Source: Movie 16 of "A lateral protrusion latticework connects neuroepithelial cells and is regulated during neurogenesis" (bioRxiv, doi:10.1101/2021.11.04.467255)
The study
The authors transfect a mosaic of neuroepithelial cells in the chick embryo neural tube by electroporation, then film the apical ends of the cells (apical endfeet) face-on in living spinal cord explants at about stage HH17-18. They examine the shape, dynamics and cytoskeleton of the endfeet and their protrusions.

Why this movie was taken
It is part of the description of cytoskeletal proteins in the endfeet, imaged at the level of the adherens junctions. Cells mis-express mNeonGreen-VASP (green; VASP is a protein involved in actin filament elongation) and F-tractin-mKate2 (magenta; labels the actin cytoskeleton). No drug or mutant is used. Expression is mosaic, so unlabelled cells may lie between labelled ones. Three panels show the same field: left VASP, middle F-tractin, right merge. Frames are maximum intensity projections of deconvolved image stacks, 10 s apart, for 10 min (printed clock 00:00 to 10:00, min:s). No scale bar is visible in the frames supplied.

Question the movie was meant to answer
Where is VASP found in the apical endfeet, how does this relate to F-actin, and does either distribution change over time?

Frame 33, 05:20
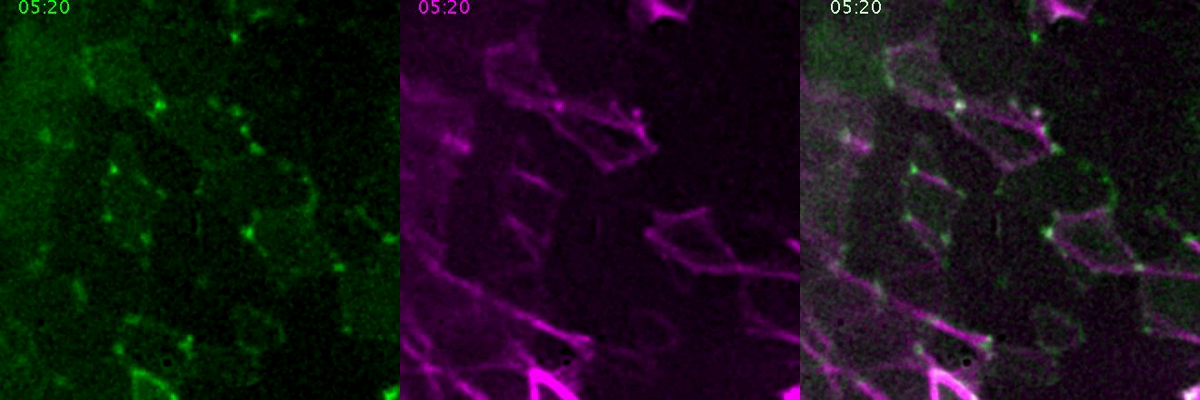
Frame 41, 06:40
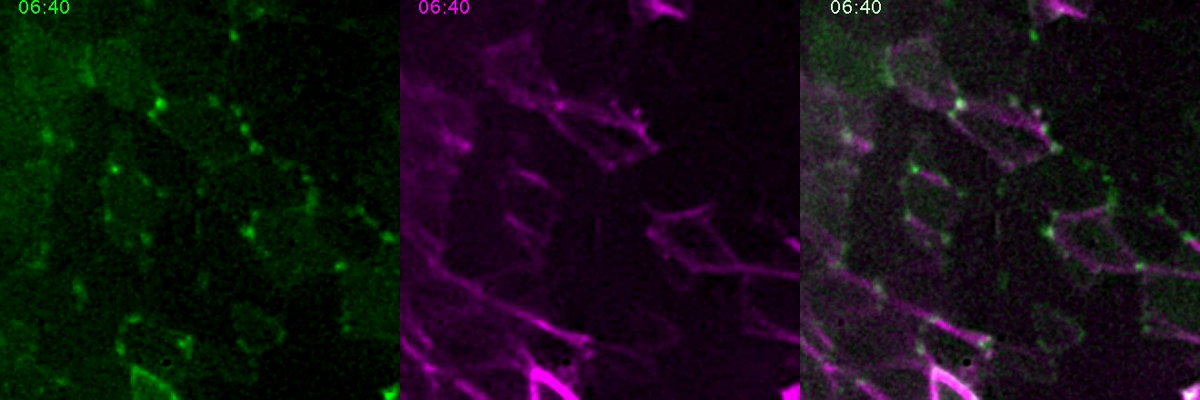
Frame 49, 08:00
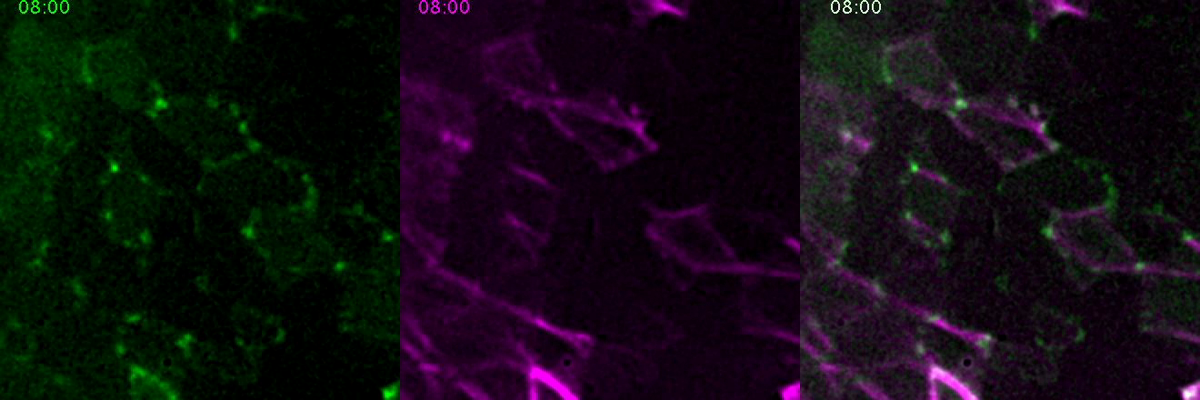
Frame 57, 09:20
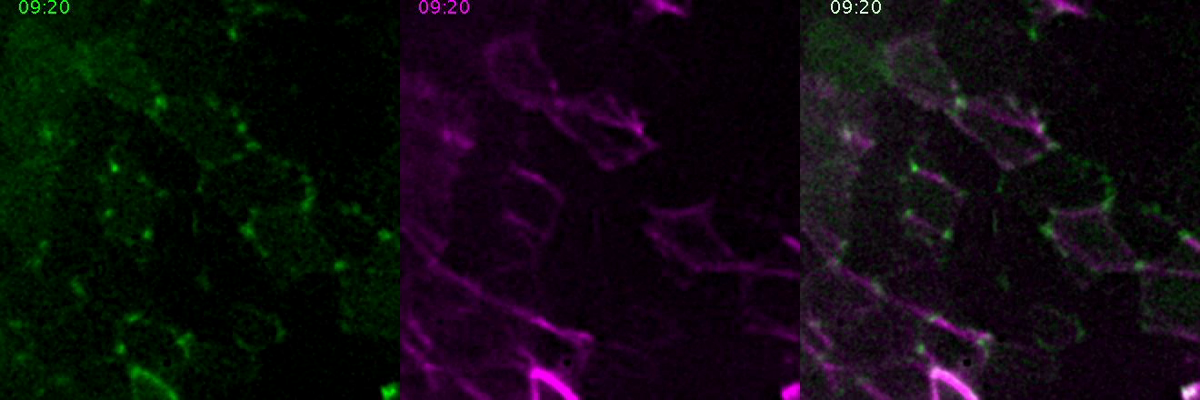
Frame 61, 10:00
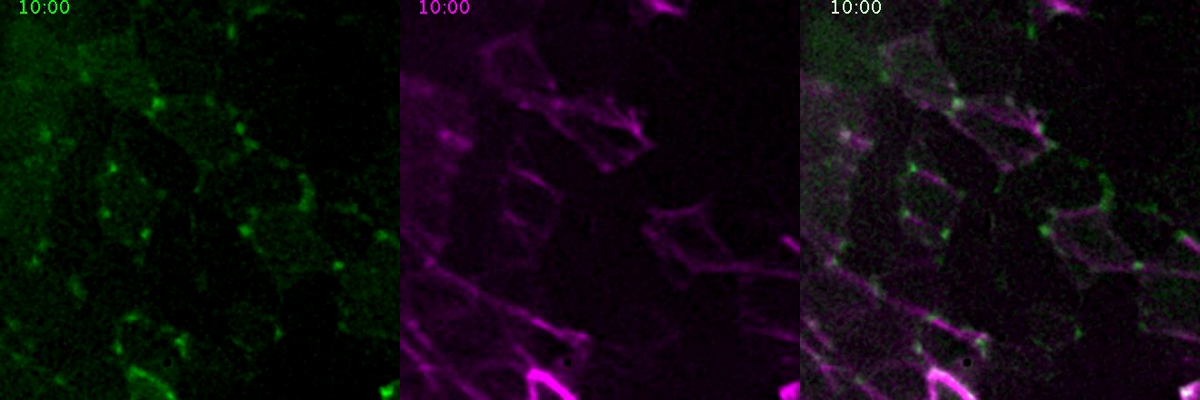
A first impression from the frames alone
The cable peels inward from a row of fixed VASP sites, leaving actin spurs. VASP spots stay in a row at the outer border while the cables gather inside, and short actin spurs become visible between them from about 05:40, then look like stalks late on. Together these resemble a contractile belt separating from parts of its junction while discrete sites hold on. From other work, neurons leaving the chick neural tube constrict an apical actin cable before abscission, so partial belt withdrawal is a possible but unproven link. Growing protrusions with VASP at their tips would look similar. No abscission is seen.

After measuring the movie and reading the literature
Actin rearranges at one border; no belt peeling
At one edge of one filmed cell, a faint outer actin strand moves about 0.2 micrometres inward and actin dips and then builds up on one existing VASP spot, but the main actin cable does not pull away and the 'spurs' do not behave like remains of a departing belt.

The claim was that the actin belt of an elongated endfoot pulls inward from fixed VASP sites and leaves actin spurs, perhaps before delamination. The decisive markers (membrane, N-cadherin, myosin, separate z-slices, cell fate) are absent, so junction attachment, cause and fate are untested. This is one endfoot with four VASP sites and two spurs.

The VASP row is real, four of four spots. The field drifts by several pixels, so I measured actin against VASP in the same frame. The spots themselves move 2-4.5 px and the endfoot shortens by 5-8%.

The main cable does not withdraw at any of three positions. From the A-B chord it goes from 18.3 to 17.8 px, and an artificial 2 px shift was recovered. A fainter outer arc does draw in left of A by almost 4 px (about 0.2 um), which partly agrees with the first reader, but mostly before frame 33. Between A and B it moves about 1 px and partly returns.

The spurs have different histories. At B actin sits on VASP from the first frames, as the published still also shows, and later both fade. At A actin drops, then rises about threefold from its trough between frames 21 and 36. The rise exists in raw intensity. But it is only 1.3-1.75 fold over the first frames after bleach correction, and raw actin ends near its starting value. A leftover should not gain actin. Nor is it simple transfer from the arc: the arc stays flat while A gains.

I therefore favour local strand remodelling with fluctuating actin at a VASP-marked site, at about 50%. A small protrusion seen through the maximum projection (20%) and a depth or tilt effect (15%) remain open. C and D fall while A rises, which argues against uniform defocus.

In Movie 15, the one comparable movie, none of 26 spots gains actin twofold within 15 frames. Here two of 35 do, and only site A with VASP changing less than 1.3-fold. Movies 13 and 18 show another level.

The paper reports VASP at junctions and protrusion tips, without this sequence in what I read. The nearest known result is VASP at focal adherens junctions with perpendicular actin. Delaminating chick neurons have a constricted, still peripheral cable in smaller endfeet. Nothing here shows delamination. This is a modest single-site observation, and the belt-peeling reading fails its main tests.

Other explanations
1. Belt peels and leaves residual spurs (first reader): about 10%. FOR: the outer arc moves in about 4 px left of A while A stays; overall raw actin outside the main cable falls (1356 at f5 to 613 at f59). AGAINST: the main cable does not withdraw; most arc movement precedes f33; B has actin from f1; A gains actin from f21 to f37.

2. Small sub-apical protrusion, or protrusion remnant, with VASP at its tip: about 20%. FOR: ENA/VASP mark lateral protrusion tips, these contain actin, and the maximum projection would overlay them on the junction. AGAINST: neither tip advances beyond its VASP spot and VASP was there first. Not excluded at A or B without membrane.

3. Tilt, z change or projection: about 15%. FOR: drift up to 4.7 px reversing late; the dip and recovery at A; late dimming at B, raw 105 to 65 between f45 and f53. AGAINST: nearly flat focus index; A rises from f21 to f37 in raw values while C and D fall, so not a uniform focus effect.

4. Neighbour-owned VASP or actin: about 5%. VASP-positive, F-tractin-poor cells lie nearby; fill above A is 10.7 against 1.3 far away.

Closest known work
Nearest: PMC4661603 (passages read). VASP, zyxin and TES at punctate focal adherens junctions contacted by perpendicular F-actin in endothelial cells, lost with a ROCK inhibitor. Same: VASP puncta with short radial actin. Differs: cell type, tension tested. Left as new: only the time course of one site in one neuroepithelial endfoot.

PMC8995095 (passages read): published version of the source; same movie and the static claim of VASP at junctions, no time course found in what I read.

PMC5653239 (passages read): chick neural tube, constricted and still peripheral actin cable in delaminating cells with endfeet typically 1-2.5 um. Differs: this endfoot is about 6 um long, shortens 5-8%, and no cable withdraws.

PMC10202830 (abstract only): cingulin and paracingulin tether myosin-2 to junctions. Five searches found no report of this exact event.

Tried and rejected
Raw coordinates rejected because of drift; VASP-to-cable distances within each frame and chords between VASP spots used instead. E-D chord fits hit their bounds at 0.5 and 0.65; the 0.35 fit did not, and its outer arc moves in from 13.6 to 7.2 px, in the direction of the first reader's claim, but the chord rotates as the cell shortens (inner cable 3.1 to 1.5 too), so I rely on the E-A chord. VASP-fill edge as a membrane stand-in was too noisy. Spot-to-actin-skeleton distances show no general separation: median 3.6 to 2.8 px here, 1.4 to 2.0 in Movie 15. Tracks G and I jumped and were dropped. The first census included jumped and dim tracks; a check replaces it. My first idea of direct re-routing of arc actin to A was weakened by the summed-actin test.

